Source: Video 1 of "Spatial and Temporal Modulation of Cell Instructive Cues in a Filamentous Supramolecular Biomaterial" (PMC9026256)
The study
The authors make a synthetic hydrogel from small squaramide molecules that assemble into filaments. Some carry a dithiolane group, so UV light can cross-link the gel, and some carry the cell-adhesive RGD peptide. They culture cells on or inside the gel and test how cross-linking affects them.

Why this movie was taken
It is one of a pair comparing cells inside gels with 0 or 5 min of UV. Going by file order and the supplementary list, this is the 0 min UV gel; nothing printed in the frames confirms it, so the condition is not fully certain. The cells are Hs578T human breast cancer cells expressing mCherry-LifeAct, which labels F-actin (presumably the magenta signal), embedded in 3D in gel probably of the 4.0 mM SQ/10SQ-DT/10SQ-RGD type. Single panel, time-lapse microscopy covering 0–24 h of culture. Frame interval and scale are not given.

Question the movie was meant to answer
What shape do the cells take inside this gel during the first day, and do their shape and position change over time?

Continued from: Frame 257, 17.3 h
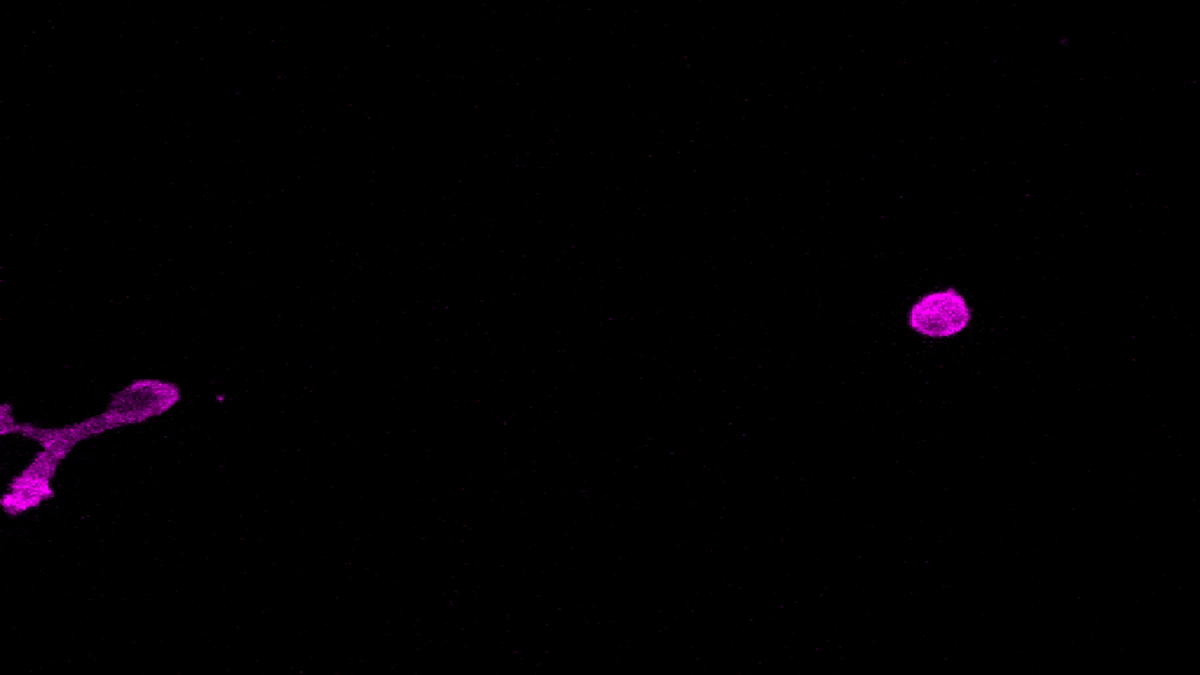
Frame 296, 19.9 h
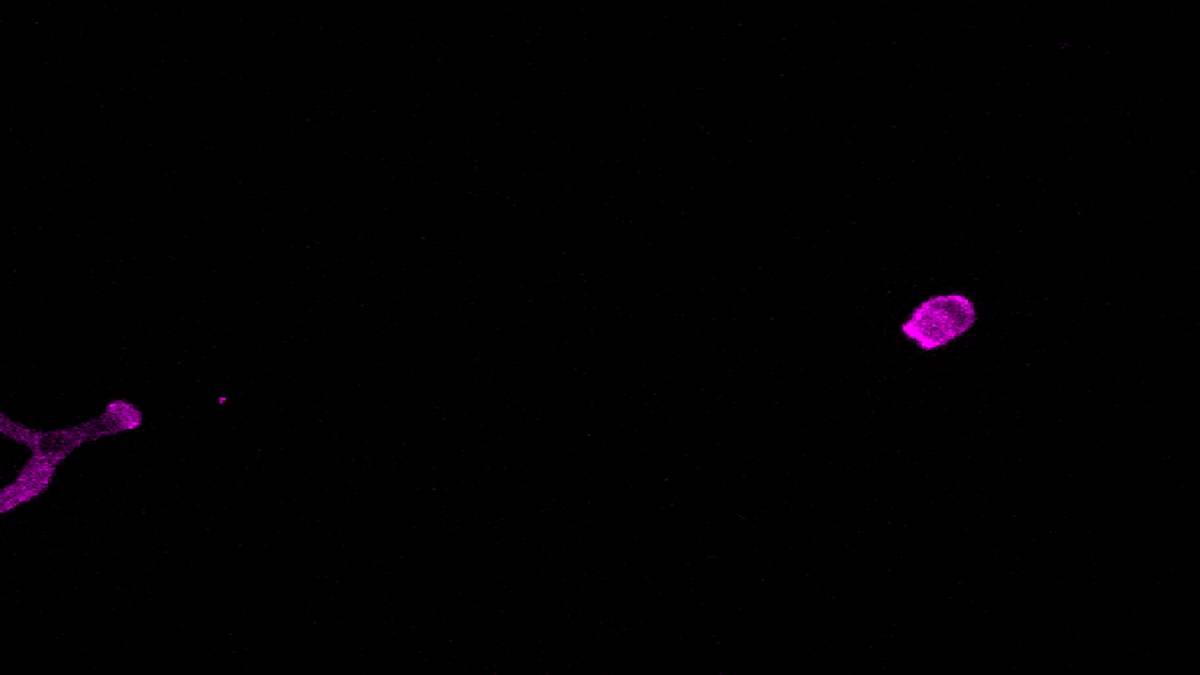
The branching cell is again drawing its bulk forward, while both arms reach out of view. Its rear edge retracts quickly until 18.1 h, nearly pauses until about 19.0 h, then withdraws further by 19.9 h, a total of about one body width. The torn-off remnant stays put. The rear shrinks to a small LifeAct-rich bulb as the neck ahead and one arm thicken. The dim oval leaves the bulb, and a dim zone now lies near the fork. This suggests that the nucleus has passed the neck, so its earlier standstill was temporary, although displaced cytoplasm could look similar. Rear contraction and pull from the arms probably combined; which arm leads remains unclear.

The other cell withdraws a short knob by 18.1 h, then polarizes again between 18.6 and 19.0 h, elongating behind a dense F-actin cap. The cap does not hold its bearing: with the cell's long axis it swings by roughly 40–50° between 18.9 and 19.9 h, shedding a brief knob on its flank at 19.1 h, and ends as two corners. The front edge advances modestly and the rear has only begun to follow. The cell is therefore polarized but still steering, probably because no part of the front has yet secured a grip.

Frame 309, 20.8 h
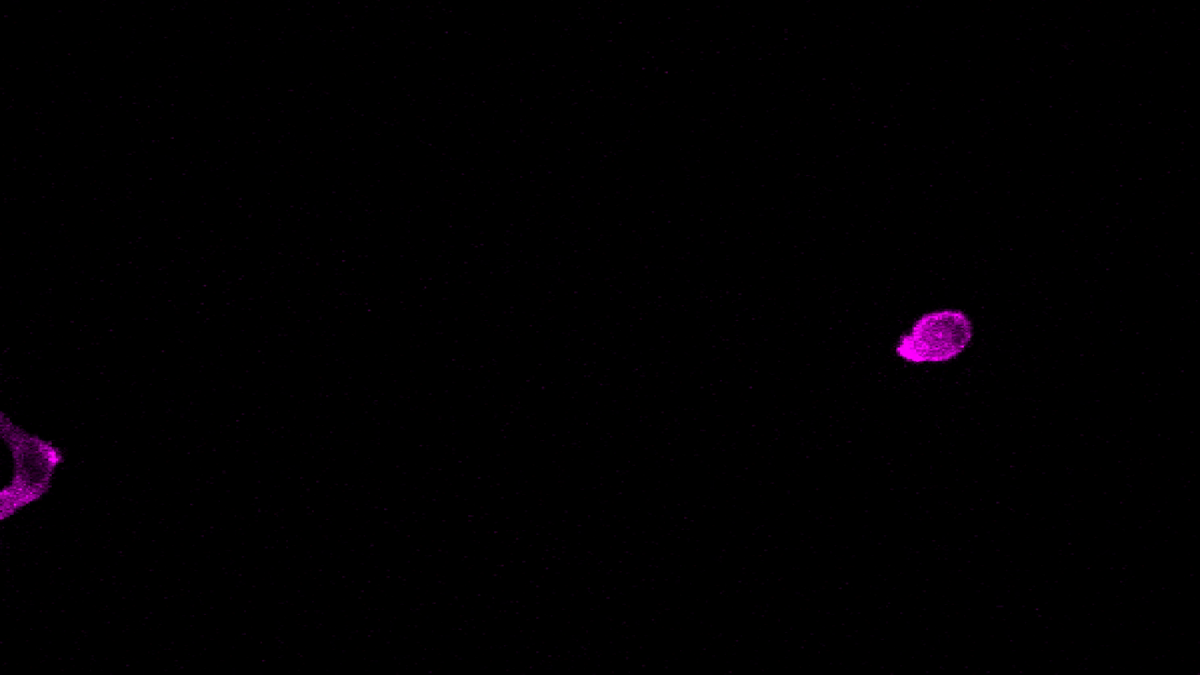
The branching cell has released its trailing bulb and drawn its rear into the fork between its arms. The rear edge travels about one length of the other cell, some three-fifths of it in the single step before 20.2 h, then slows sharply from 20.4 h. This looks like a last adhesion giving way under stored tension, followed by resistance once the bulky region reaches the fork. A dim oval outlined by LifeAct now sits there, supporting the earlier reading of a nucleus brought to the fork, and F-actin concentrated at the new rear tip probably marks contractile cortex. Both arms remain, so the cell may be hung across the gel between two paths. The stationary remnant fades from view by 20.6 h, perhaps breaking down or leaving focus.

The other cell keeps its polarity but rebuilds its front: the two corners merge into a smooth cap by 20.2 h, then a knob becomes an F-actin-dense lobe, slightly necked off by 20.8 h. The body shifts only modestly, partly sideways, so grip still seems poor.

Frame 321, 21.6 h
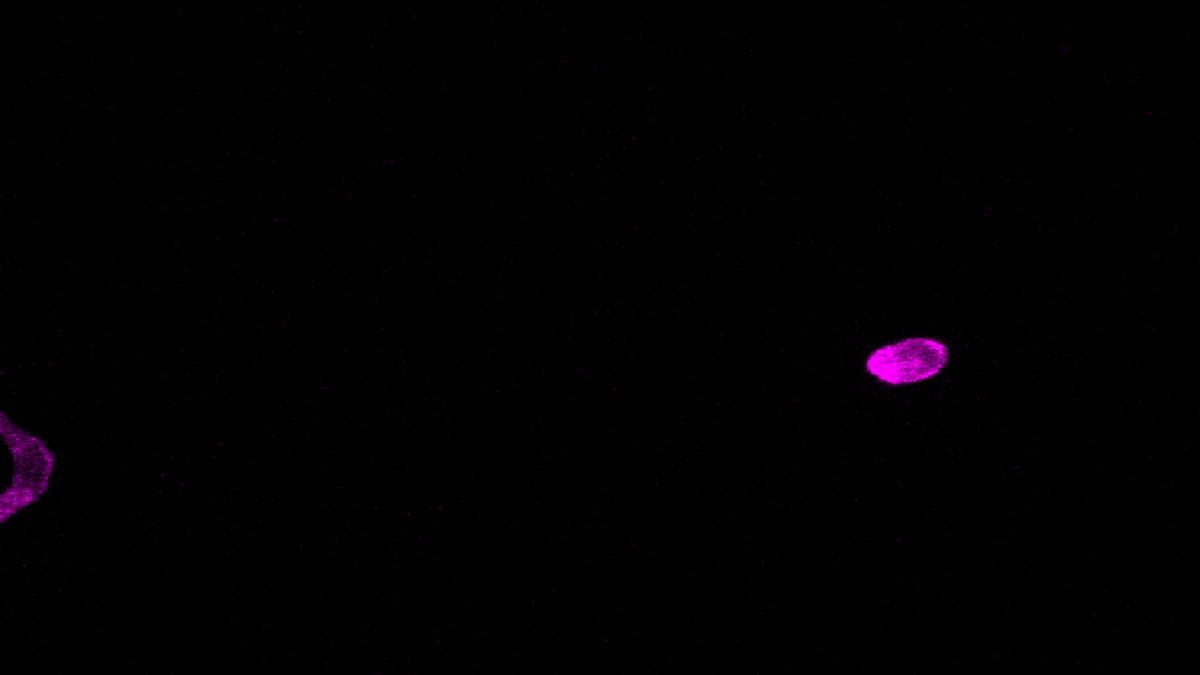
The previously stalled cell now converts its polarity into travel, gaining about half a body length with its rear following. Its F-actin-dense lobe loses the neck that set it apart: a small knob beside it at 21.0 h is absorbed by 21.4 h, leaving a smooth cap as the whole front. The cell first shifts mostly sideways, then speeds up along the cap's direction. Front and rear advance almost together until the last step, when the front gains more and the cell elongates. This suggests steady coupling between the cap and the rear, unlike its earlier extend-then-retract cycle, and weakens my inference of poor grip. A dim zone, probably the nucleus, sits behind the cap. The other cell's near-stationary position argues against drift.

That branching cell rounds its pointed rear as the LifeAct spot there disperses by 21.3–21.4 h, with only a slight retraction. Local contraction or a last adhesion has probably resolved, while both arms and the dim oval remain at the fork.

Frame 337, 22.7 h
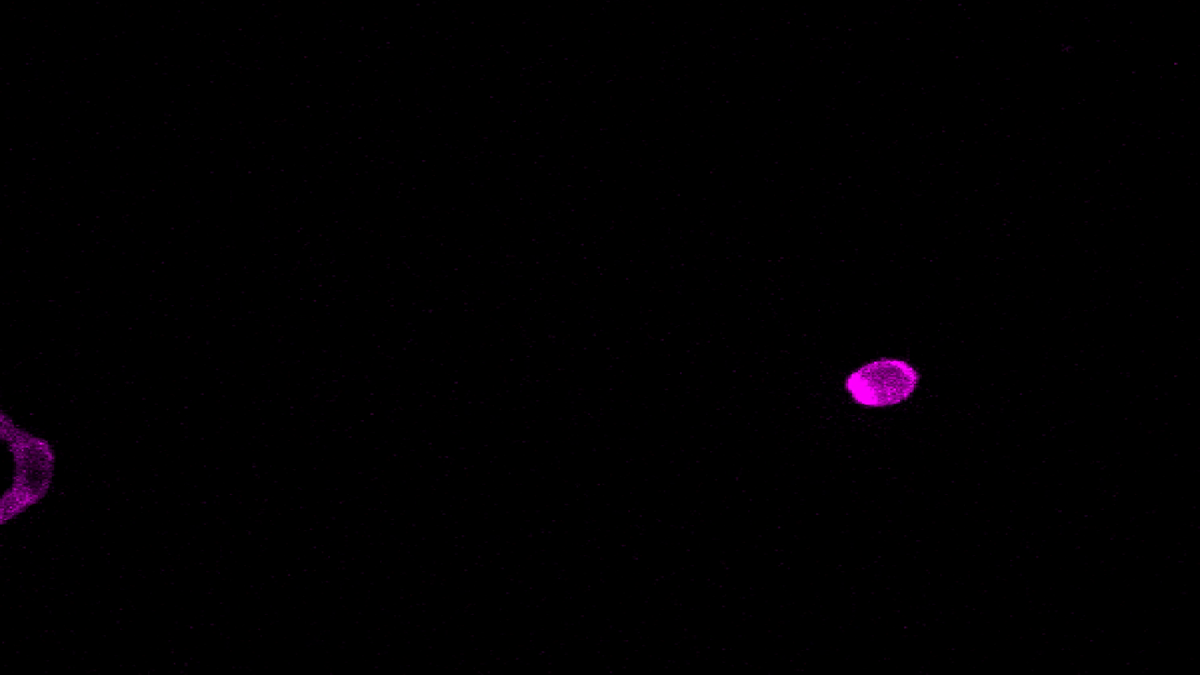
The travelling cell keeps moving in the same general direction, now with a pulsing front rather than a steady cap. Its dense F-actin cap disperses by 21.8 h, when the front stops and the rear closes in, so the cell shortens. It still advances with LifeAct spread more widely at 22.1 h, then rebuilds a pointed, actin-rich nose by 22.3 h. That nose is absorbed by 22.4 h as the rear follows again, and a broad cap re-forms by 22.7 h. Net gain is about 0.4 body length, partly sideways, with the rear covering more ground than the front.

These small extend-then-retract steps qualify the steady coupling I described at 21.6 h. Probably actin polymerization renews the front in bursts while myosin draws up the rear; polarity outlasts each cap. The dim zone, probably the nucleus, stays toward the rear.

The branching cell holds its dim oval at the fork with no clear advance, consistent with balanced pull from two arms or confinement there.

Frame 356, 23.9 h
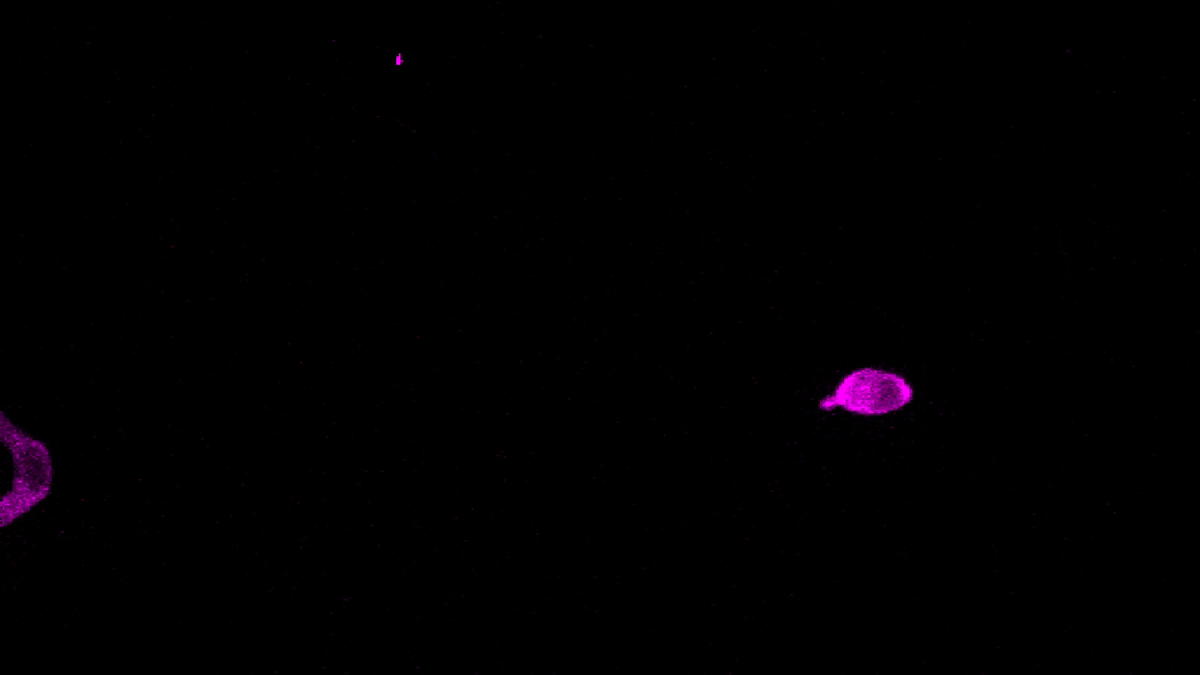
The travelling cell slows and changes how it probes the gel, replacing its broad front with a narrow protrusion. Its front creeps ahead until 23.5 h while the rear follows only slightly, so the cell lengthens a little and gains less than a fifth of a body length, partly sideways. The dense F-actin cap spreads back into the cell from about 23.3 h and the body then stalls. A small knob appears at the front by 23.7 h, and by 23.9 h it is a thin process with an F-actin-rich tip, about a quarter of a body length long. Focused actin polymerization, perhaps into a gap between filaments, probably drives it; a necked bleb that has rebuilt its cortex remains possible. It resembles the other cell's early protrusions, so the two cells may share a repertoire.

The branching cell stays held at the fork. After a day, shape and travel still differ between the two cells, so gel composition alone does not dictate either.

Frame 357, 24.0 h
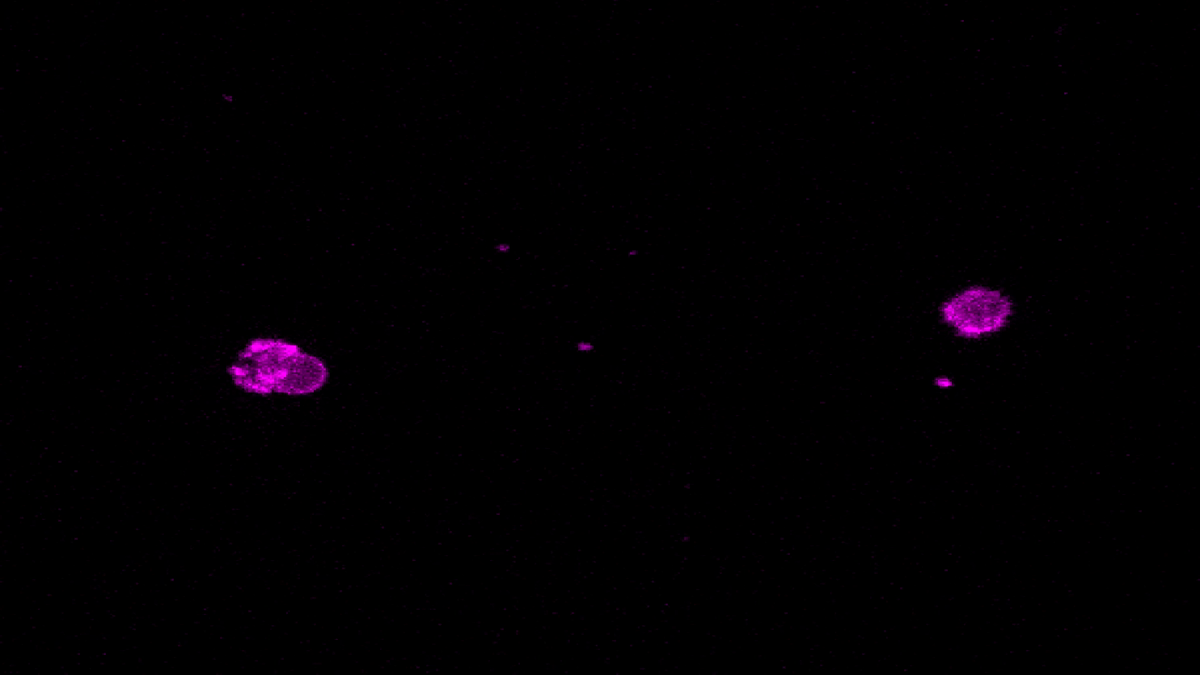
The last frame is not the next step in these cells' behaviour: the recording has wrapped round to its beginning, so it does not show the cells rounding up or abandoning their protrusions. Both cells are compact again near their 0 h positions, and the persistent specks of debris, including the F-actin-rich fragment beside the oval cell, lie within a small fraction of a cell length of where they lay at 0 h. That fragment is therefore the same early debris and has nothing to do with the thin process at 23.9 h.

The cells are close to, but not identical with, the 0 h frame, so this is probably a slightly earlier time point. If so, it adds one thing. The branching cell is already lopsided, with dense F-actin patches crowded at the end where its first fingers form and a smooth, dim lobe opposite. Its initial front may thus have been set before the 0 h frame, perhaps by blebs or short protrusions. The other cell has a rough-edged, rounded cortex with LifeAct strongest along one side.

The continuous record therefore ends at 23.9 h, with one cell probing and the other held at its fork.

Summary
Two Hs578T cells, compact at 0 h, polarize F-actin within the gel. Polymerization probably extends their protrusions, while RGD adhesion and myosin contraction convert extension into travel.

One cell branches repeatedly, reverses direction around 7–8 h and becomes bipolar by 10–11 h. Its old front then dominates: the body creeps that way from about 12 h, jumps forward at 13.3–13.6 h as its rear lets go, then lengthens, forks and draws its bulk through a narrow waist (15–17 h). Its rear retracts in steps, with one abrupt release at about 20 h that brings it to the fork. It ends more than three initial body lengths from its start, held between two arms that leave the field.

The other cell makes one brief protrusion at 2.3 h, moves behind a smooth F-actin cap at 4–6 h, loses polarity by 11 h and stays largely rounded and in place until about 19 h, apart from a failed repolarization at 15–16 h. It then repolarizes, swings its front round, travels from about 21 to 22.7 h, and slows as a thin process forms by 23.9 h, just under two body lengths from its start.

The 24.0 h frame returns cells and debris to nearly their 0 h positions: the recording has looped back to an early time point, so that frame is not an outcome.

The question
Both shape and position change, but differently in each cell. One goes from rounded (0.0 h) to knobbed and bipolar (8.2–11.3 h), then long and forked (16.0 h), and moves far enough to partly leave the field (20.8 h). The other alternates between rounded or oval and capped forms, moving in episodes (4.2–6.0 and 21–22.7 h). The gel therefore permits polarization and migration without forcing one shape.

The movie answers this clearly for these two cells, but only partly for the gel: two cells cannot represent a population, the scale is missing, and motion in depth is unseen. In the companion movie of a gel given 5 min of UV, one of two cells extends an arm nearly as long as its body, yet neither body moves more than about a quarter of its length. That fits cross-linking hindering travel more than protrusion, but two cells per gel can only hint at it.

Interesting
1. The dim oval, probably the nucleus, crosses a waist at 15.4–16.0 h, pauses, then reaches the fork at about 20 h. Nuclear passage may limit speed here, as it does when breast cancer cells enter narrow hydrogel channels (PMC11338266). I am moderately confident, since cytoplasm could also look dim. A nuclear dye with labelled filaments, plus myosin inhibition, would test this and show whether the gel is constricting the cell.

2. A spur on the rear flank stays fixed in the gel from 13.6 h, is stretched to a faint bridge and left as a separate LifeAct-positive remnant by 16.0 h, which fades by 20.6 h. It may be membrane torn off at a strong adhesion, or a vesicle left on a retraction fibre, as in other migrating cells (PMC11473597). Its separation is clear; its nature and fate are uncertain. Membrane, integrin and tetraspanin labels, focal stacks, and gels without RGD would help.

3. The second cell loses polarity and regains it hours later, while the branching cell keeps protruding. This could reflect local differences in the gel, or cell state such as cycle stage or contractility. The difference is clear, but its cause is a guess. Tracking many cells with a cell-cycle reporter and mapping local gel mechanics would separate these.

